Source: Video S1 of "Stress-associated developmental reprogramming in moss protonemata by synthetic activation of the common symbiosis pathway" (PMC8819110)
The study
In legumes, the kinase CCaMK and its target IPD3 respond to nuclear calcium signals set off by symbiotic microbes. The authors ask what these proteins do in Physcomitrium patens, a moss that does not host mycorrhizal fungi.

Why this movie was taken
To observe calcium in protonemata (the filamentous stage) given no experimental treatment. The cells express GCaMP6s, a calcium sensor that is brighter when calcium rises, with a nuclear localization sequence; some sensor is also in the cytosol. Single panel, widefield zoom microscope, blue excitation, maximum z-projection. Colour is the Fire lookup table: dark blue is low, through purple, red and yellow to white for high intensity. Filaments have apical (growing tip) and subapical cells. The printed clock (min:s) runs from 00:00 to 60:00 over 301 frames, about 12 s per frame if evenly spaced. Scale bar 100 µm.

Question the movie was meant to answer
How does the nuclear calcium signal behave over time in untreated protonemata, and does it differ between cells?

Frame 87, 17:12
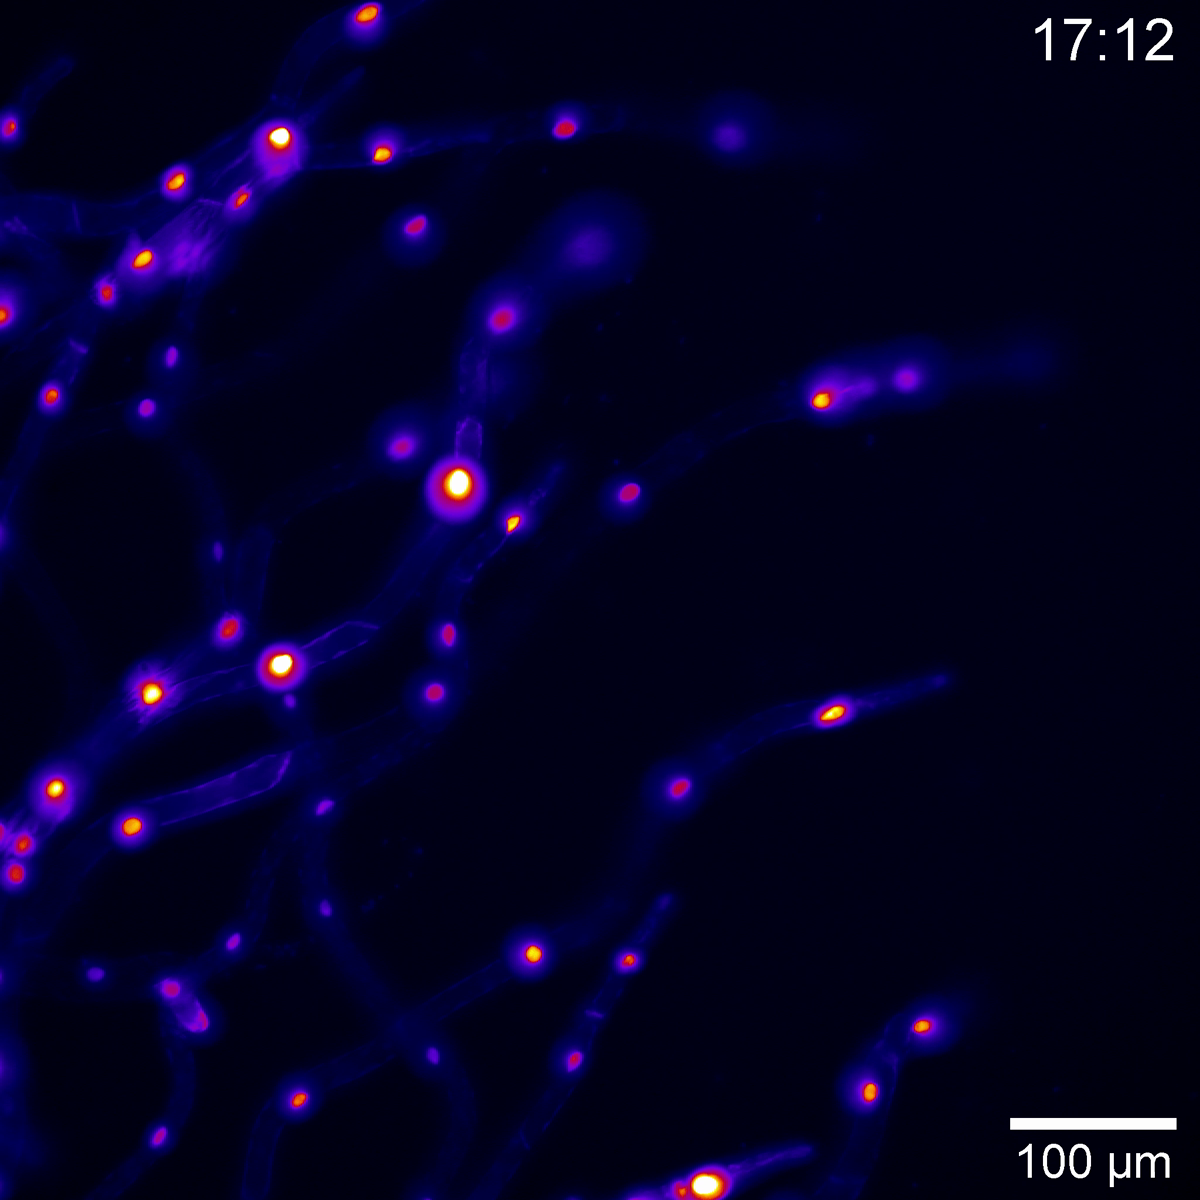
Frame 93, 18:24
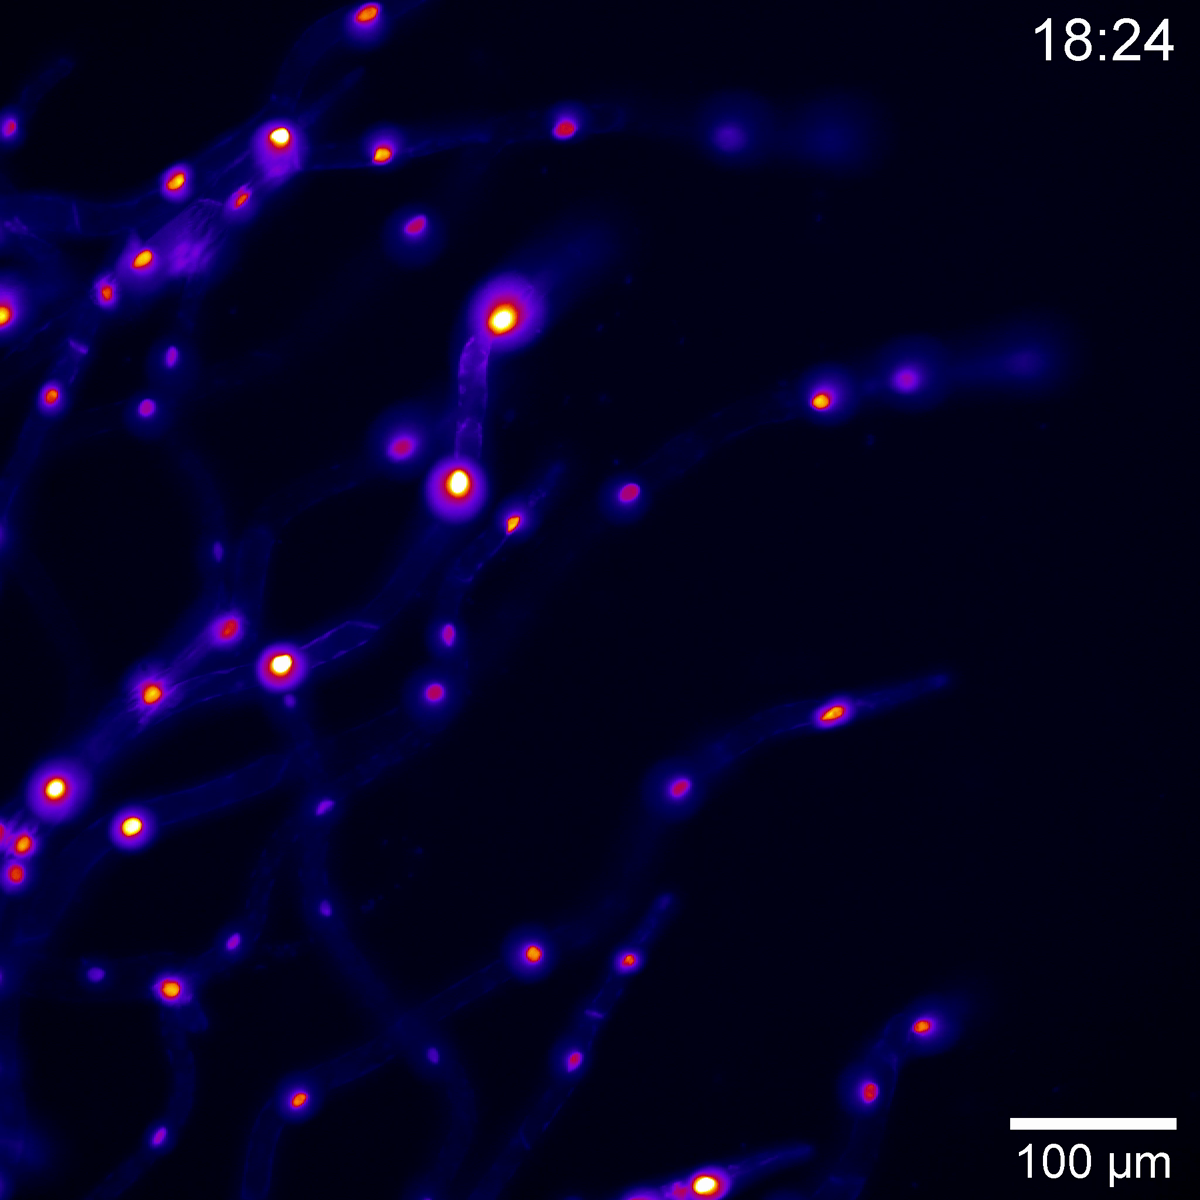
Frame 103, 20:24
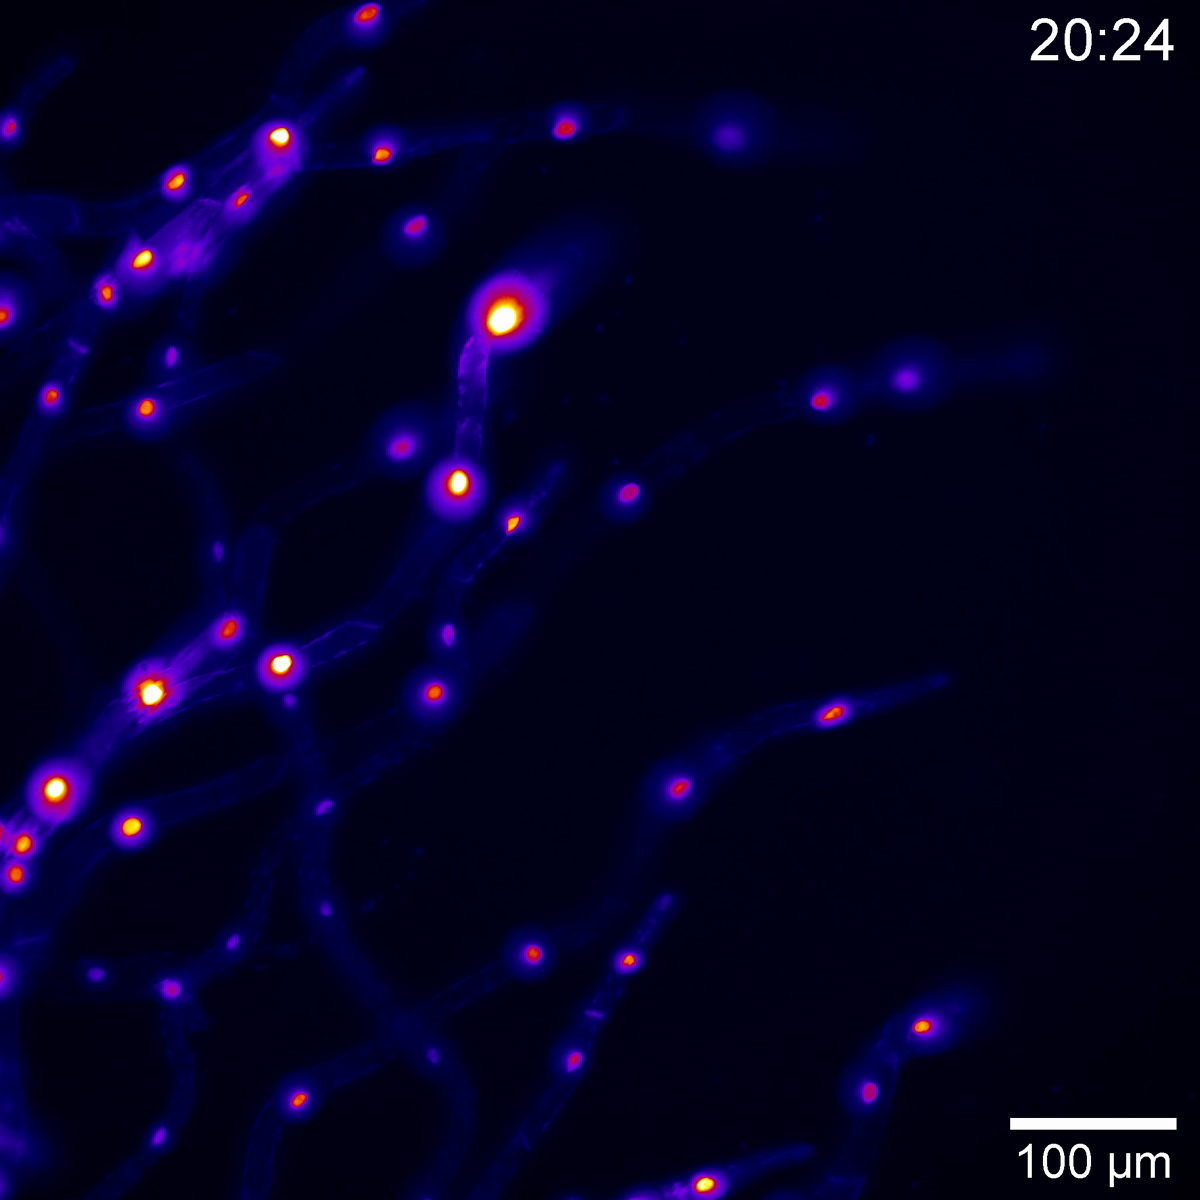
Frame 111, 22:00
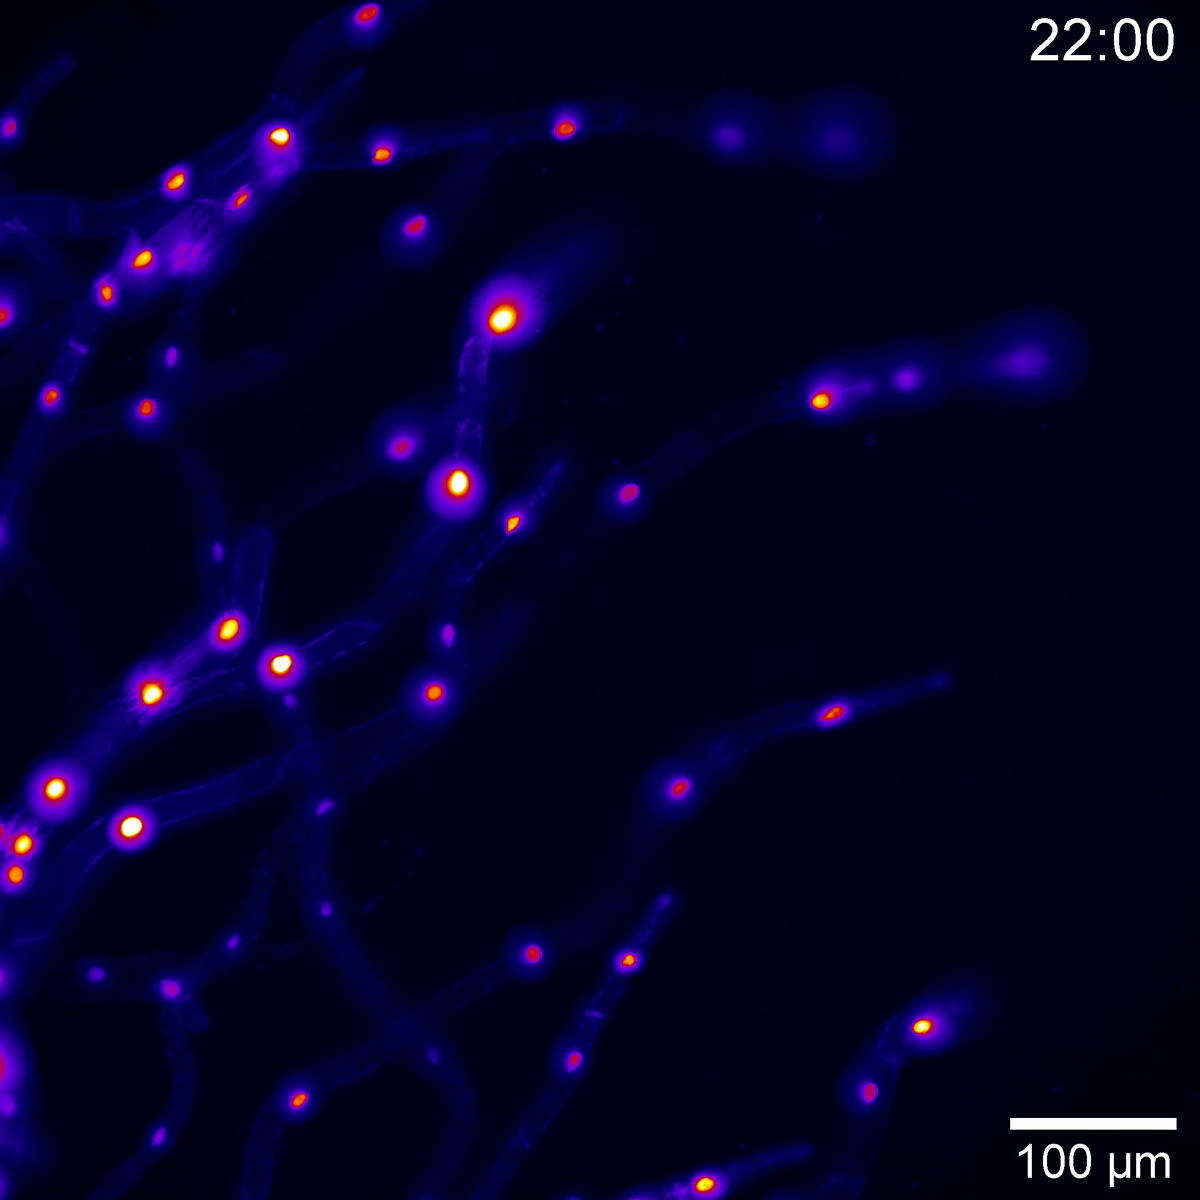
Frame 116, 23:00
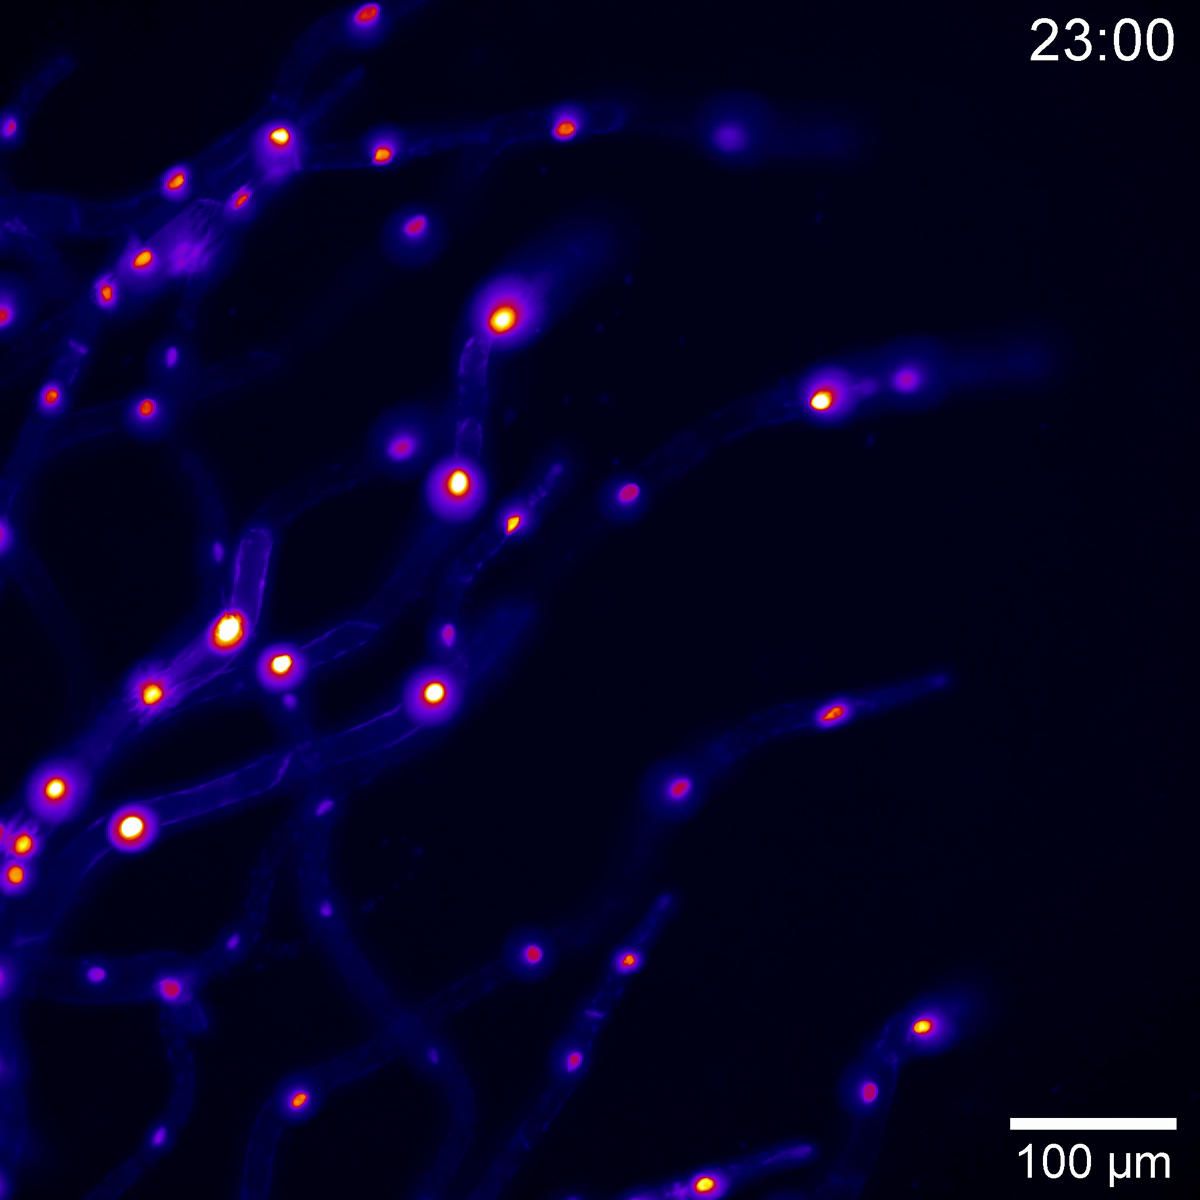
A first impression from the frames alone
Tip cycling stops when the cell's own nucleus enters a sustained high state. Seen: regular tip transients end near 18:00, 32:00 and 34:00, close to when each filament's apical nucleus rises strongly. The different stop times argue against a global bleaching or focus cause. Inference: sustained nuclear or whole-cell calcium may inhibit channels, deplete stores or disrupt the actin and vesicle system behind tip cycling. The blurred filament is a useful fourth test. Causality is not shown.

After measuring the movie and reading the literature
Strong tip calcium pulses end near nuclear brightening
In one recording of moss filaments, strong calcium pulses at the growing tip ended within one pulse interval of that cell's nucleus entering a long bright-calcium state in 9 of 11 cells, but weaker pulses often continued, and in the paper's second movie tips fell silent in 8 of 8 cells without that state, so the nucleus is not shown to be the switch.

What could not be tested comes first: neither nuclear calcium nor imaging light was varied, so cause is open, and the one control movie goes against a nuclear switch.

Apical cells of moss filaments show calcium pulses at the tip, roughly every 3-5 min in the cells with a regular train. The first reader saw these end as the cell's own nucleus became bright for a long time. For strong pulses this holds in all three named filaments, and under an automatic rule in 9 of 11 apical cells the last strong pulse lies within one pulse interval of nuclear onset (p = 3e-5 against shuffled pairing). Strong pulses fall from 34 in 949 cell-frames before onset to 3 in 2186 after it, and cells compared at the same clock time still differ (3 against 12.4 expected). Added test pulses were recovered and halo controls stayed dark.

The claim must be narrowed. Counting weaker pulses, only 3 of 11 cells fit and the pairing is not significant (p = 0.16). F6 keeps strong tip events long after its nuclear rise. An earlier eight-cell figure of mine was partly hand-chosen and is replaced. 'Stops' should read 'loses strong pulses'.

The nuclear explanation is not supported. In the second movie 8 of 8 apical tips pulse alongside brief nuclear spikes, with at least one tip pulse after the first nuclear spike, and all fall silent, most at 24-31 min, without a comparable high nuclear state. This is the outcome the first reader said would refute the idea, though the sensor differs. In the main movie the uppermost tip fires a full pulse after nuclear onset, and strong pulsing does not return when two nuclei fall back.

A cell-wide change of calcium state, perhaps hastened by blue excitation, fits best at about 50%. An older cell rises before the apical nucleus in 6 of 7 filaments. The authors warn of light stress, and blue sensor light triggers waves in this moss under some conditions. These are inferences.

Figure 7 and Figure S10 plot nuclei only; no tip trace was found. The nearest paper opened, PMC12944216, reports spontaneous tip pulses, spreading waves and chitin slowing of tip waves. What is left as new is the timing of strong-pulse loss against the nucleus, in one movie. A useful test would vary light dose and use a red-shifted sensor.

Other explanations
1. Sustained nuclear calcium shuts off the tip: 10%. For: 9 of 11 cells paired for strong pulses. Against: mmc3, 8 of 8 silent without it; F6 still shows strong tip events at 65 and 158 after onset at 25; silence outlasts the nuclear fall in two cells; weak pulses persist; the uppermost filament fires a full pulse after onset. Open: only long elevation may matter, or mmc3 silence may have another cause.
2. Last tip wave invades the cell body and sets the nuclear state: 15%. For: relay frames 87-90 show tip brightness spreading back. Against: the 25% nuclear onset precedes the last strong tip pulse in uppermost, F10 and F11.
3. Signal relayed from the older cell changes both, independent of light: 15%. For: 6 of 7 filaments in base-to-tip order. Against: F7; waves may themselves be light-driven; silence in mmc3 has no sustained relay.
4. Bleaching, focus, display or threshold effect: 10%. For: result depends on pulse threshold (p = 0.16 at >= 5). Against: pulse recovery, stable tips, spread of times.

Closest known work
PMC12944216 (opened), nearest: cytosolic GCaMP6f in the same moss. Same: spontaneous tip pulses (median 85.5 s), pulses that stay local or spread, slow waves within and between cells, waves triggered by blue sensor excitation in some conditions, chitin slowing tip waves by 39% and said to dissipate the apical gradient. Differs: no nuclear sensor, tip waves slowed by added chitin. Left as new: timing of the loss of strong tip pulses against the cell's own nucleus, in one untreated movie.
PMC8819110 (source, opened): nuclear spikes only.
PMC10434737 and PMC5853864 (abstracts only): peroxide-evoked long-distance signals in the moss; calcium spiking on growth arrest in pollen tubes.

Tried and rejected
Went against my reading: the threshold test (3 of 11 at >= 5, p = 0.16), F6 throughout, F5 at >= 10, F9 under the relative threshold, F7 for relay order, and the uppermost pulse after onset. My first eight-cell statistic was partly hand-chosen and is withdrawn as the headline. One shared stop time or bleaching in the main movie: rejected by spread and shuffling. Lost detection: rejected by pulse recovery in eight cells. Halo: off-filament controls dark. Weak high state in mmc3: late level 6-24% of spike range; an onset rule scaled to each trace does trigger in mmc3, at about 258-261 from edge smoothing or a wrap at the trace end in five cells and during spiking in M3, M5 and M8, so those values were not used. mmc3 is an imperfect control: different sensor, possibly different settings.

